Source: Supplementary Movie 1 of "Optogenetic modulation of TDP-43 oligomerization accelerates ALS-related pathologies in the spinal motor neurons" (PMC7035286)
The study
The authors build a light-controllable form of TDP-43, a protein linked to ALS, and examine its effects in living zebrafish. Zebrafish have two TDP-43 genes, tardbp and tardbpl; n115 and n94 are their respective CRISPR knock-out alleles.

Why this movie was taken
To test whether tagged TDP-43 proteins are functional, using blood circulation as the readout. Six panels, each a live embryo in transmitted light with no fluorescence shown. Top left: n115/n115 with tardbpl intact. Top middle and right: double knock-outs (n115/n115, n94/n94) with no mRNA label. Bottom, left to right: double knock-outs injected at the one-cell stage with mRNA for zebrafish TDP-43 (TDP-43z), mRFP1-TDP-43z, or opTDP-43z (mRFP1-TDP-43z-CRY2olig, CRY2olig being a light-responsive clustering module). Arrows mark sites on the yolk surface for judging blood flow; the arrowhead marks red blood cells. The methods say flow was scored at 36–48 h post-fertilization; the exact age here is not stated. Clock 0.0–4.3 s; scale bar length not given.

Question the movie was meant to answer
Do blood cells move over the yolk in each genotype and injection condition, and how do the panels compare?

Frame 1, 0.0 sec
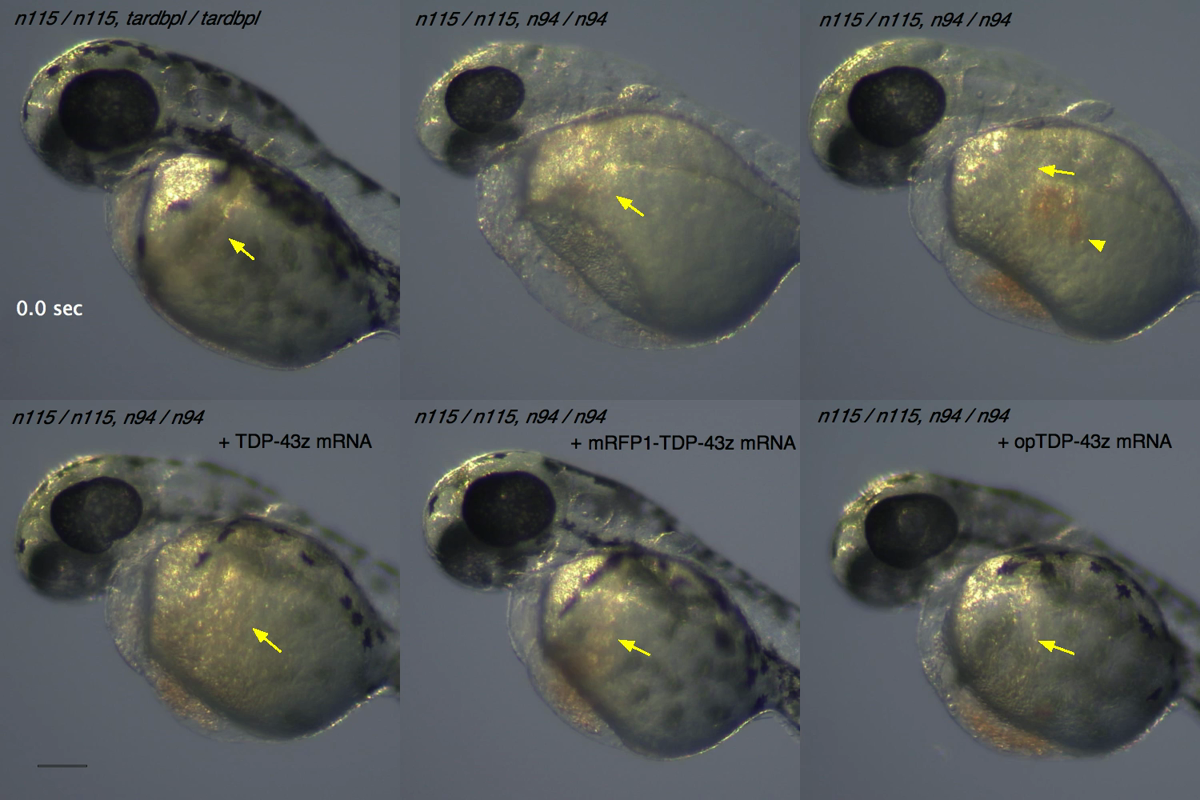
Each embryo is a closed circuit driven by a young heart beneath the head. At this stage, venous blood normally returns over the yolk through the common cardinal veins, endothelial sheets that join the heart by about 50 h (PMC13404086), so red cells crossing the yolk report both pumping and open vessels. TDP-43 is an RNA-binding protein that controls splicing. In other work, losing tardbp alone is tolerated because tardbpl is re-spliced into a full-length substitute (PMC5417676), whereas losing both leaves vessels mis-patterned and unperfused and muscle degenerating (PMC10299809). The experiment asks whether mRNA for tagged TDP-43 can stand in for both genes.

A single frame cannot show flow, but anatomy already separates the embryos. The embryo with intact tardbpl has well-pigmented melanophores over trunk and yolk. Both uninjected double knock-outs lack obvious melanophores there despite pigmented eyes, and have enlarged, clear pericardial spaces, suggesting oedema and probably some delay. One carries a faint blood tint just ahead of its arrow. In the other, haemoglobin-tinted cells sit in patches on the yolk (arrowhead), perhaps pooled or leaked, with more near the heart. All three injected embryos carry yolk melanophores and somewhat less swollen pericardia, which fits partial rescue. Their blood tint at the anterior-ventral yolk margin does not, because the arrowhead knock-out has it too: red cells form without either gene.

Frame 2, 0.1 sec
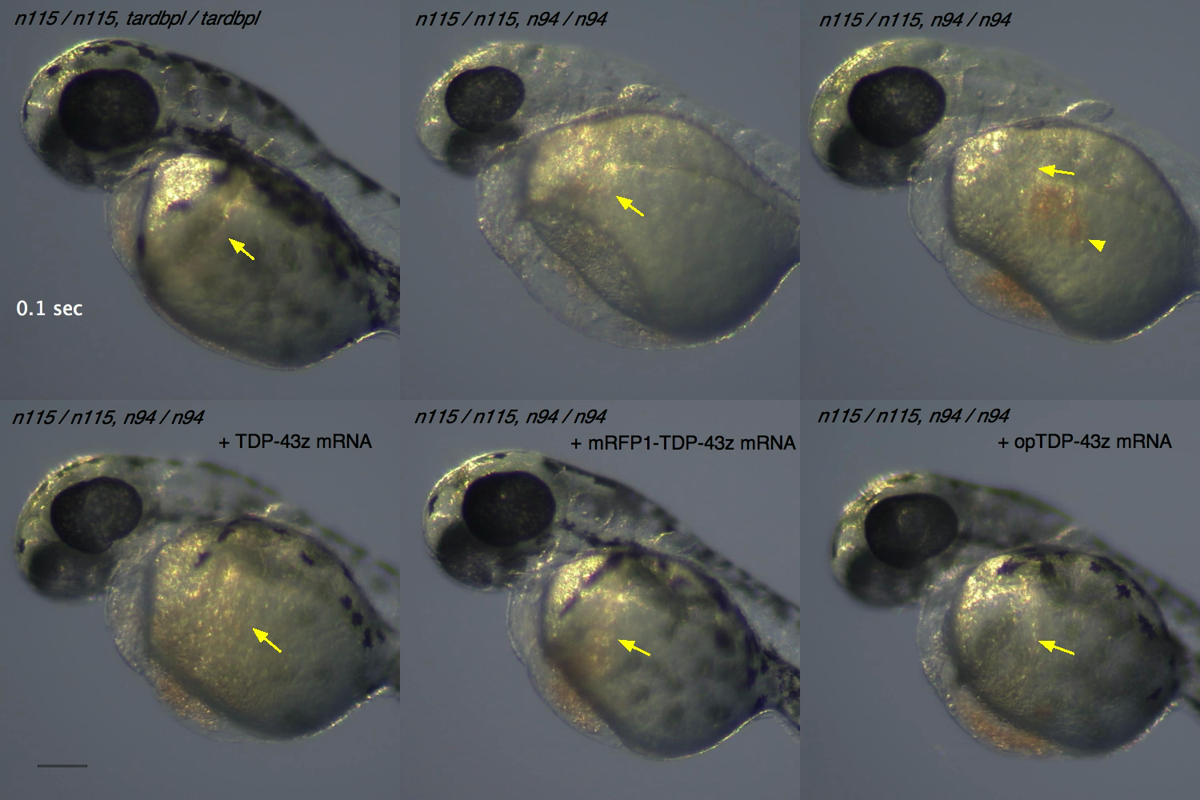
Red cells are probably already moving over the yolk where TDP-43 is supplied, although one step of about 0.07 s cannot prove it. At the usual two to three heartbeats per second it covers only a fifth of a cycle or less. In the embryo with intact tardbpl and in all three mRNA-injected embryos, the fine grain ahead of the arrow changes several times more than the posterior yolk of the same animal, where no blood tint lies. In the TDP-43z and opTDP-43z embryos it steps slightly from dorsal to ventral, and along the ventral yolk rim of the tardbpl-intact embryo cells step forward toward the heart. These are the directions expected of venous return.

In the uninjected double knock-out with haemoglobin-tinted patches, the red cells by the arrowhead keep the same outline and barely change. The other uninjected knock-out changes a little more near its arrow but without any directed step, as a surface rocked by the heart would. Telling rocking from travel needs several heartbeats.

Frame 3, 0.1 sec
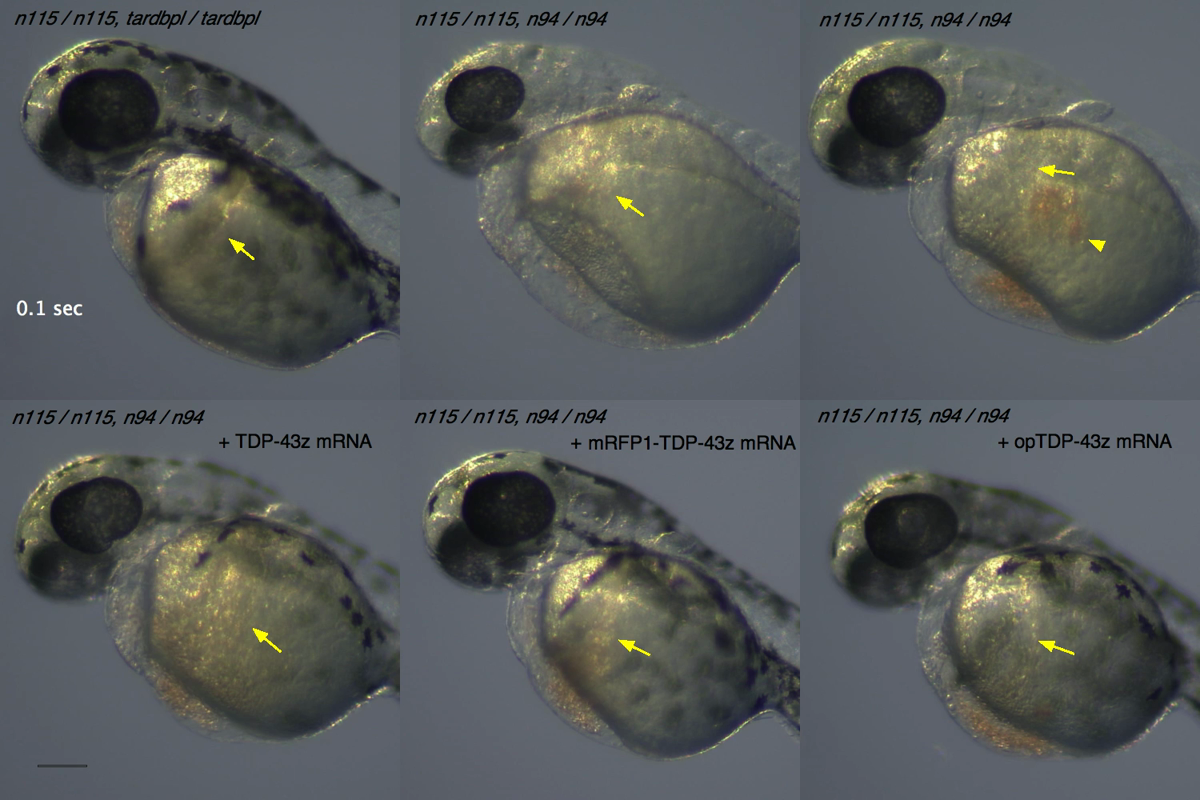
The same division between embryos persists over the next 0.07 s, again only a small part of a heartbeat. In the TDP-43z and opTDP-43z embryos the yolk grain ahead of the arrow takes another small step ventrally, and in the opTDP-43z embryo also toward the head. Red cells at the ventral yolk rim of the tardbpl-intact embryo again move forward toward the heart. The mRFP1-TDP-43z grain changes strongly, about six times more than its posterior yolk, but without a readable direction in so short a step; cells moving far between two images would look this way.

The haemoglobin-tinted patches by the arrowhead in the uninjected double knock-out hold their outline. Stillness this brief cannot distinguish a stalled circulation from the lull between two pulses of venous return, so the knock-outs need more time than the moving embryos do. Whether cells keep crossing the yolk at the arrows remains the real test of rescue.

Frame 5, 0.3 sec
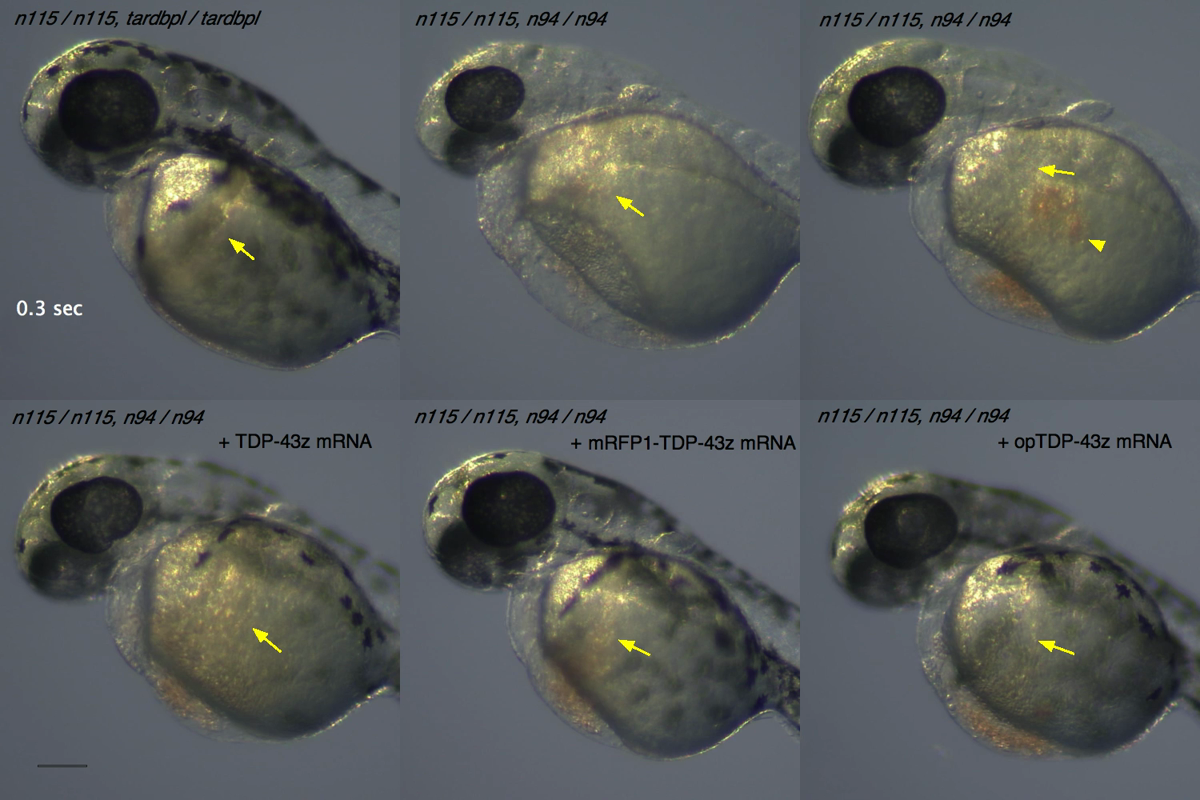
All three mRNA-injected double knock-outs now show blood moving in one direction over the yolk. Over this 0.13 s, about a third of a heartbeat, the grain around and ahead of each arrow shifts from dorsal to ventral, the course a common cardinal vein takes from the trunk down over the yolk toward the heart. Melanophores and posterior yolk stay in place, so the embryo itself is not twitching. Red cells streaming in a thin sheet would do this, each replaced before it can be followed far. In the tardbpl-intact embryo the grain ahead of the arrow is renewed almost completely from one image to the next, which suggests blood moving too fast to follow here.

In the uninjected double knock-out, the patches by the arrowhead keep their shape and position, but specks within them brighten and dim. That is what cells tilted or nudged by a nearby heartbeat would show. They go nowhere, which favours pooled cells over a working channel.

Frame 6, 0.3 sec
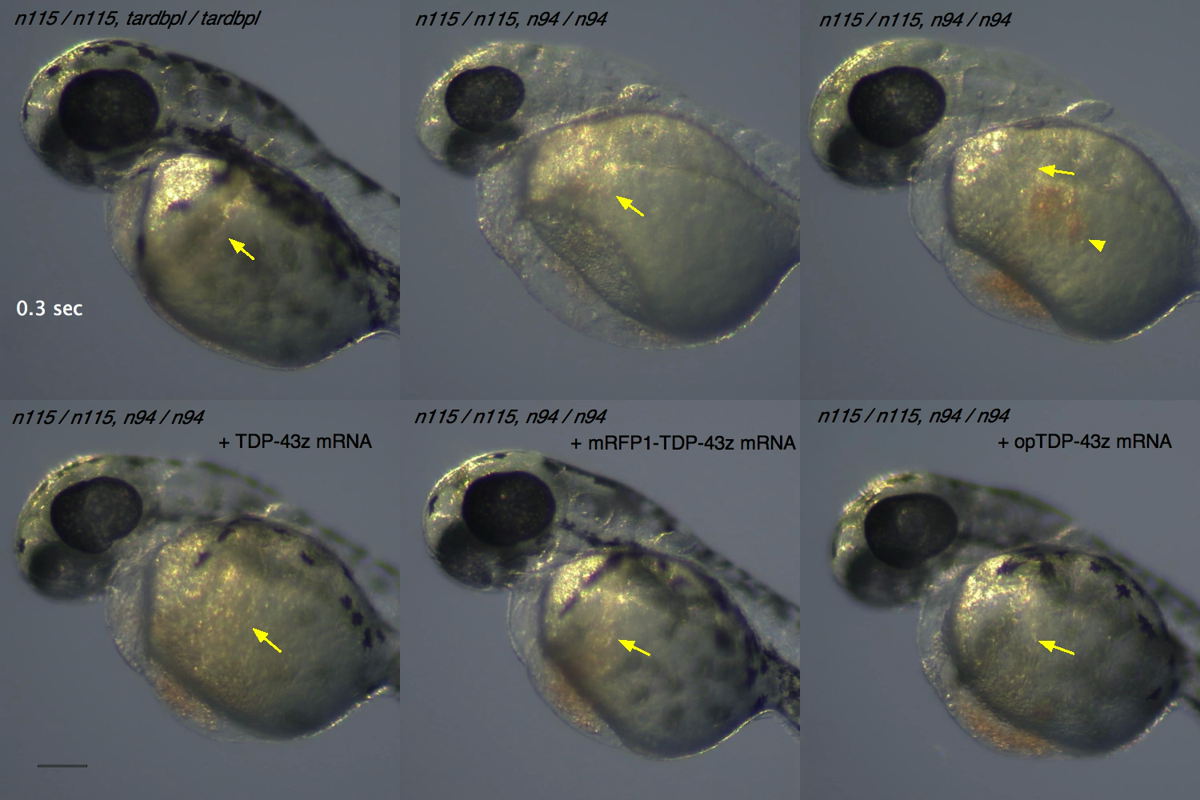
Blood over the yolk of the TDP-43z-injected double knock-out makes one of its clearer steps here. Within 0.07 s the grain between the arrow and the upper yolk moves ventrally and slightly toward the head, and the change is about six times that of its posterior yolk. Whole-body twitching would shift the melanophores too, and they stay fixed, so a sheet of red cells moving beneath the skin is the best explanation. This is the direction of venous return to the heart.

The mRFP1-TDP-43z and opTDP-43z embryos also renew their grain ahead of the arrow, though this single step gives them no clear direction, and cells at the tardbpl-intact embryo's ventral rim keep moving toward the heart. In the uninjected double knock-out, the patches by the arrowhead change in brightness again without any travel. Rocking with the heartbeat predicts that they return to the same appearance every beat, which a longer interval can test.

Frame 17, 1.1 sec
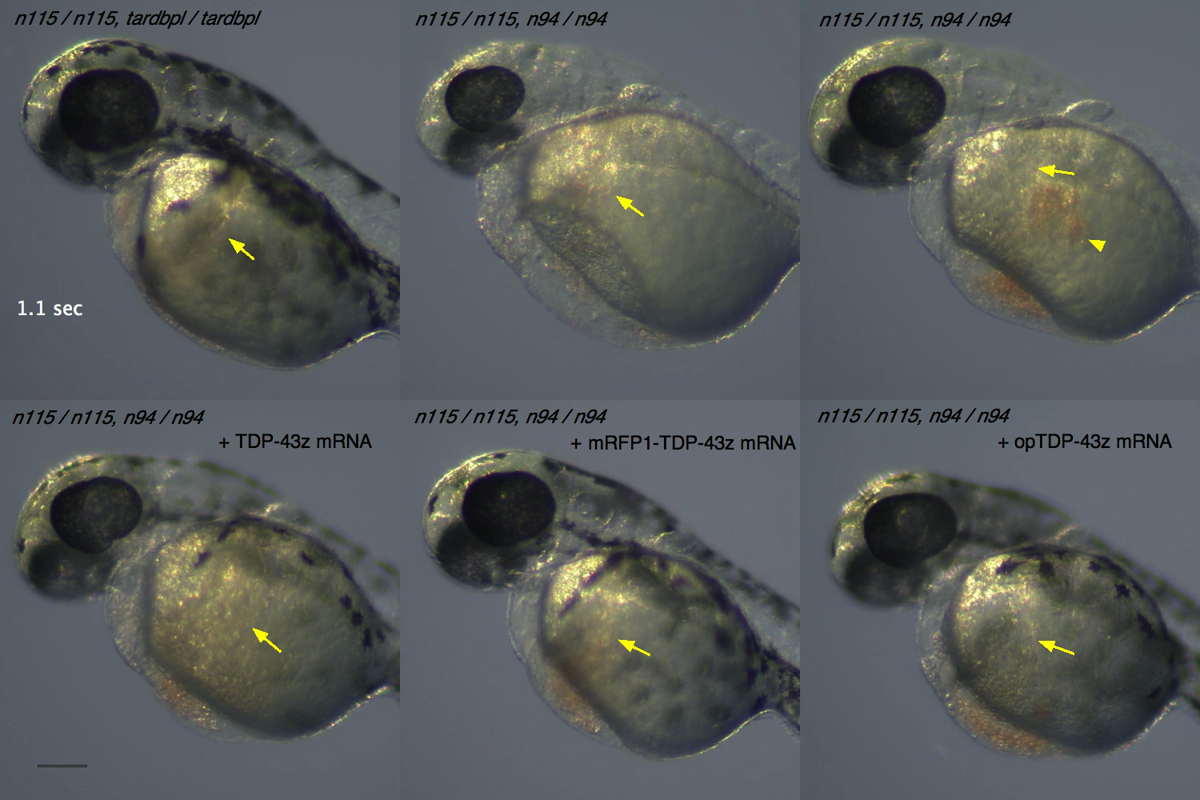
Every heart is beating, including those of both uninjected double knock-outs. Over this 0.7 s the tissue beneath the head pulses about twice in five embryos, roughly 2.5 to 2.8 beats per second, normal for about two days of age (up to 173 per minute at 50 h, PMC8589177). The uninjected knock-out without the arrowhead beats more slowly, about 1.7 per second, nearer the rate of a one-day embryo, so it may be delayed or failing.

Only four embryos turn the beat into flow over the yolk. In all three mRNA-injected embryos, mRFP1-TDP-43z and opTDP-43z included, the grain ahead of the arrow keeps travelling from dorsal to ventral. In the tardbpl-intact embryo it is renewed too quickly to follow, while cells along the ventral rim run toward the heart. In both uninjected knock-outs the yolk surface moves only in time with the heart and returns to the same pattern each beat. The patches by the arrowhead therefore rock without travelling: their cells are pooled, in a blocked channel or leaked beneath the skin.

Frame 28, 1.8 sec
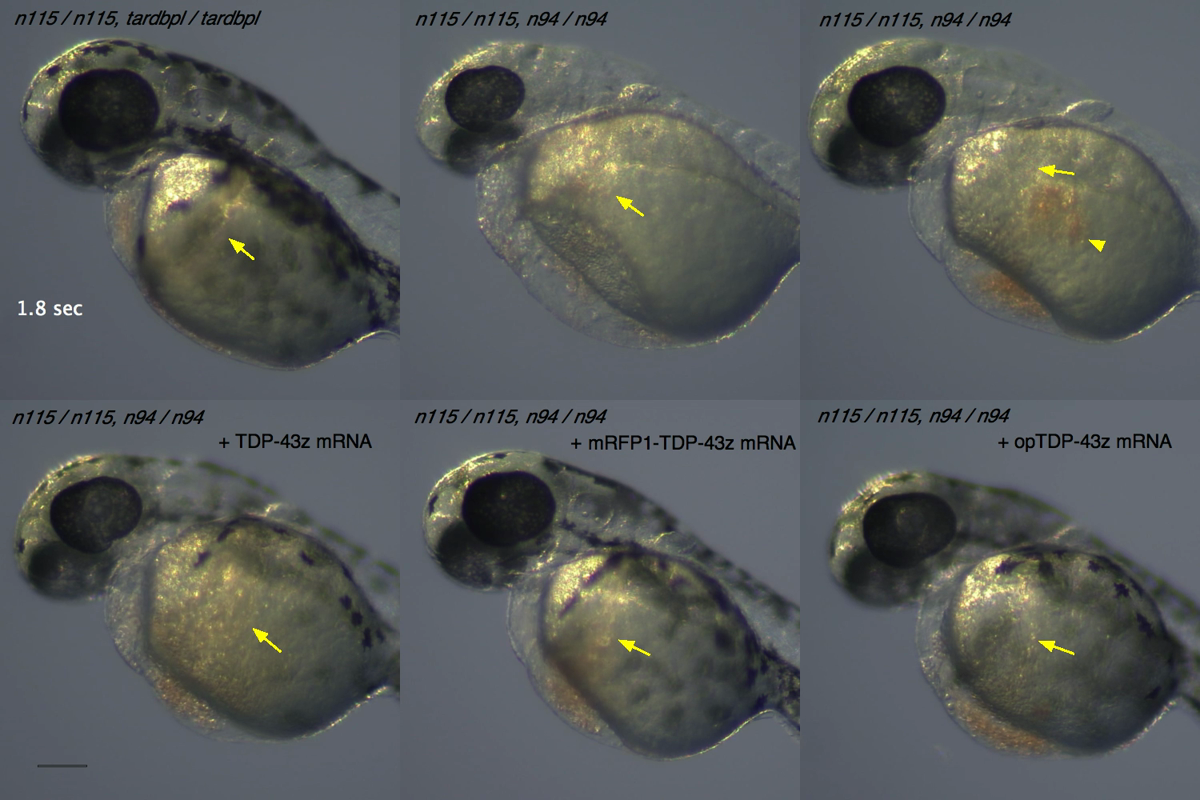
Circulation continues unchanged in the supplied embryos and stays absent from the yolk of the knock-outs over another 0.7 s, about two beats. In the mRFP1-TDP-43z embryo single bright cells or small groups can now be traced down the yolk past the arrow for several tenths of a second, so its flow does not rest on flicker alone. The TDP-43z and opTDP-43z embryos carry the same dorsal-to-ventral stream, slower at the arrow in opTDP-43z. The opTDP-43z embryo also drifts slowly as a whole, but its blood moves against its own melanophores and in a different direction from the drift.

In the uninjected double knock-out, the patches by the arrowhead have kept their shape and position for 1.8 s while specks in and beside them brighten and dim once per heartbeat. The heart therefore reaches these cells mechanically but does not carry them along. A lull between pulses can no longer explain this. The other uninjected knock-out shows only the same beat-locked rocking at its arrow.

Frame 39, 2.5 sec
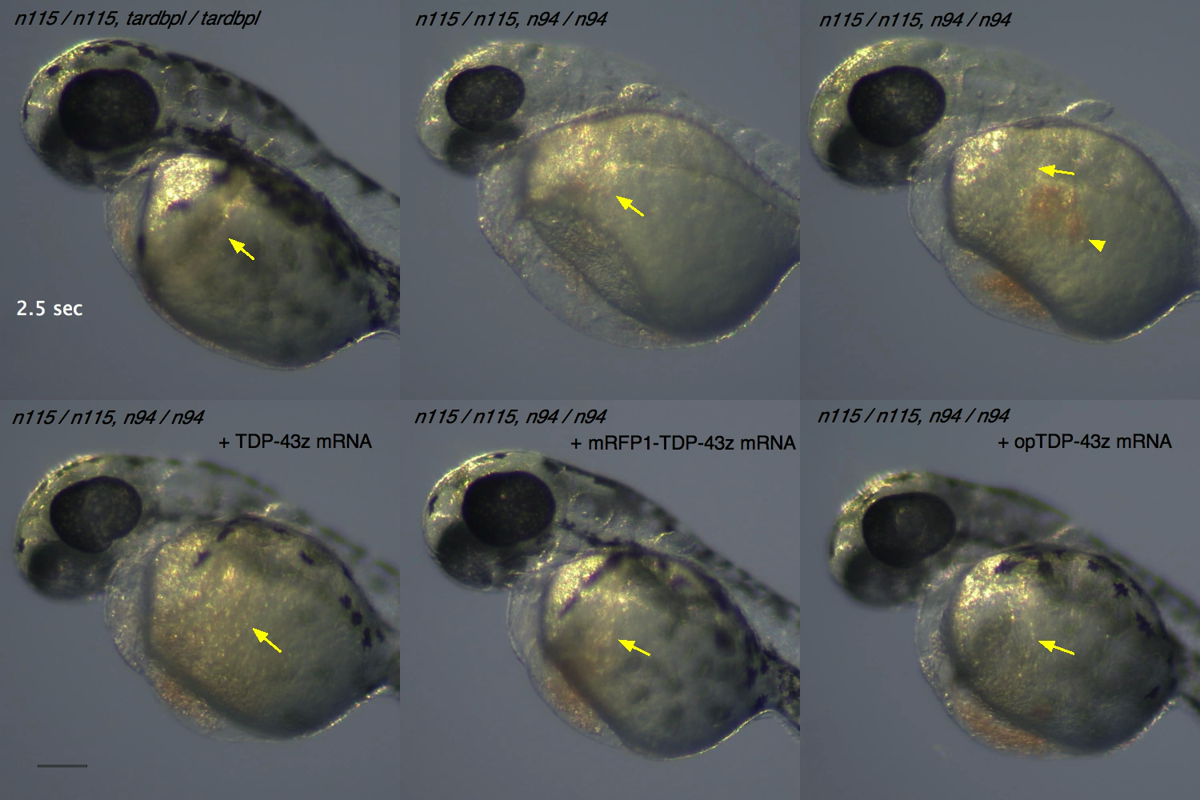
The returning stream keeps its course in the injected embryos over about two more beats, and its speed varies along the way. In the TDP-43z and mRFP1-TDP-43z embryos cells move fastest on the upper yolk, where the vein leaves the trunk, and more slowly on the lower yolk and in the blood-filled region by the heart. A channel that widens into a broad sheet would slow its blood like this, although the surface curving away from view also shortens the apparent path. In the TDP-43z embryo the stream bends toward the head as it nears the heart, and in the opTDP-43z embryo it also runs ventrally and slightly forward past the arrow.

The uninjected double knock-outs have working heartbeats but no such stream. The patches by the arrowhead have held their position for 2.5 s, and even weak through-flow should have reshaped them. In the other knock-out, the heart visibly shakes the swollen pericardium and the indented front of the yolk with each slow beat, while the tint at its arrow stays put.

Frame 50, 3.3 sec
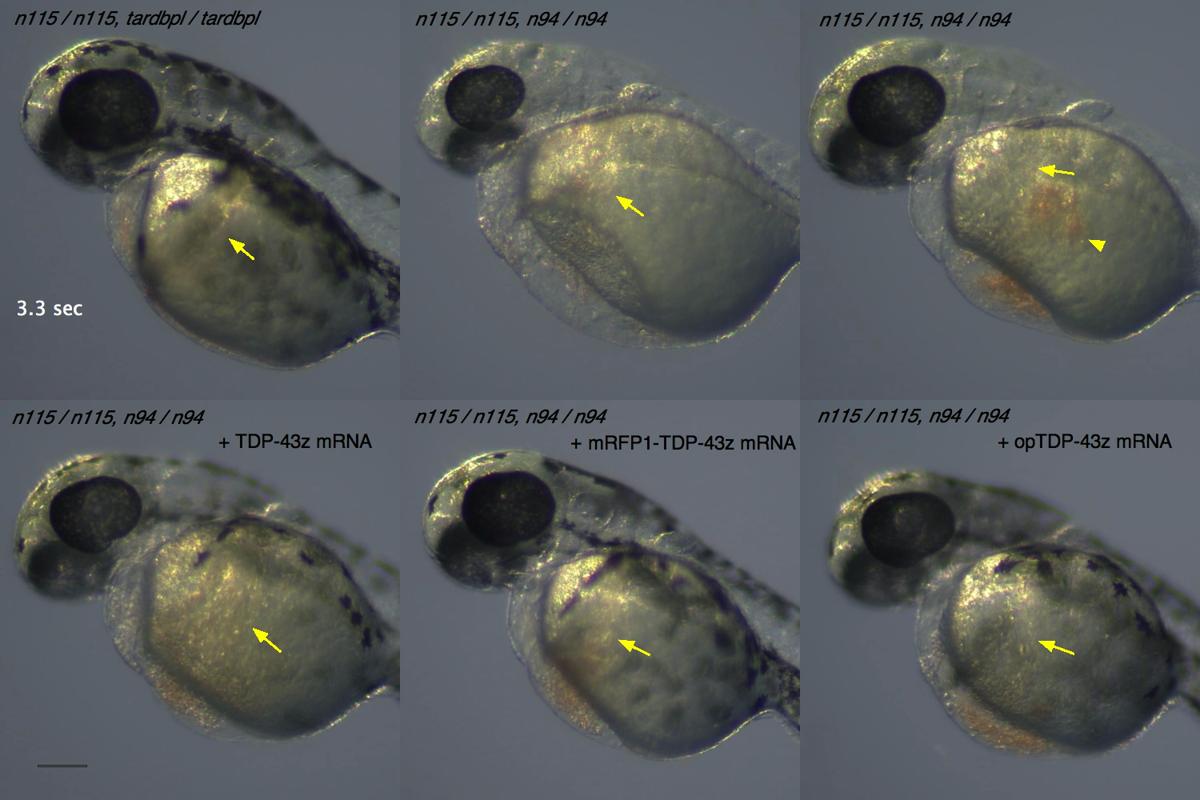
Red cells go on crossing the yolk at all three injected embryos' arrows for another 0.7 s, about two beats. The grain advances at roughly a seventh to a sixth of an eye diameter per second in the TDP-43z and mRFP1-TDP-43z embryos, about the pace of cells at the tardbpl-intact embryo's ventral rim, and at about half that at the opTDP-43z arrow. These are minimum speeds, because fast cells drop out of the comparison; in the tardbpl-intact embryo the blood at the arrow itself is faster than can be followed. The opTDP-43z difference could reflect weaker rescue, a wider vein or where the arrow lies, and one embryo cannot decide.

In the uninjected double knock-out, the haemoglobin-tinted patches have stayed put for 3.3 s, rocked by each beat but not carried. Protein made from a one-cell-stage mRNA dose has thus probably sufficed while heart and vessels formed in the injected embryos, since injected mRNA generally decays over days.

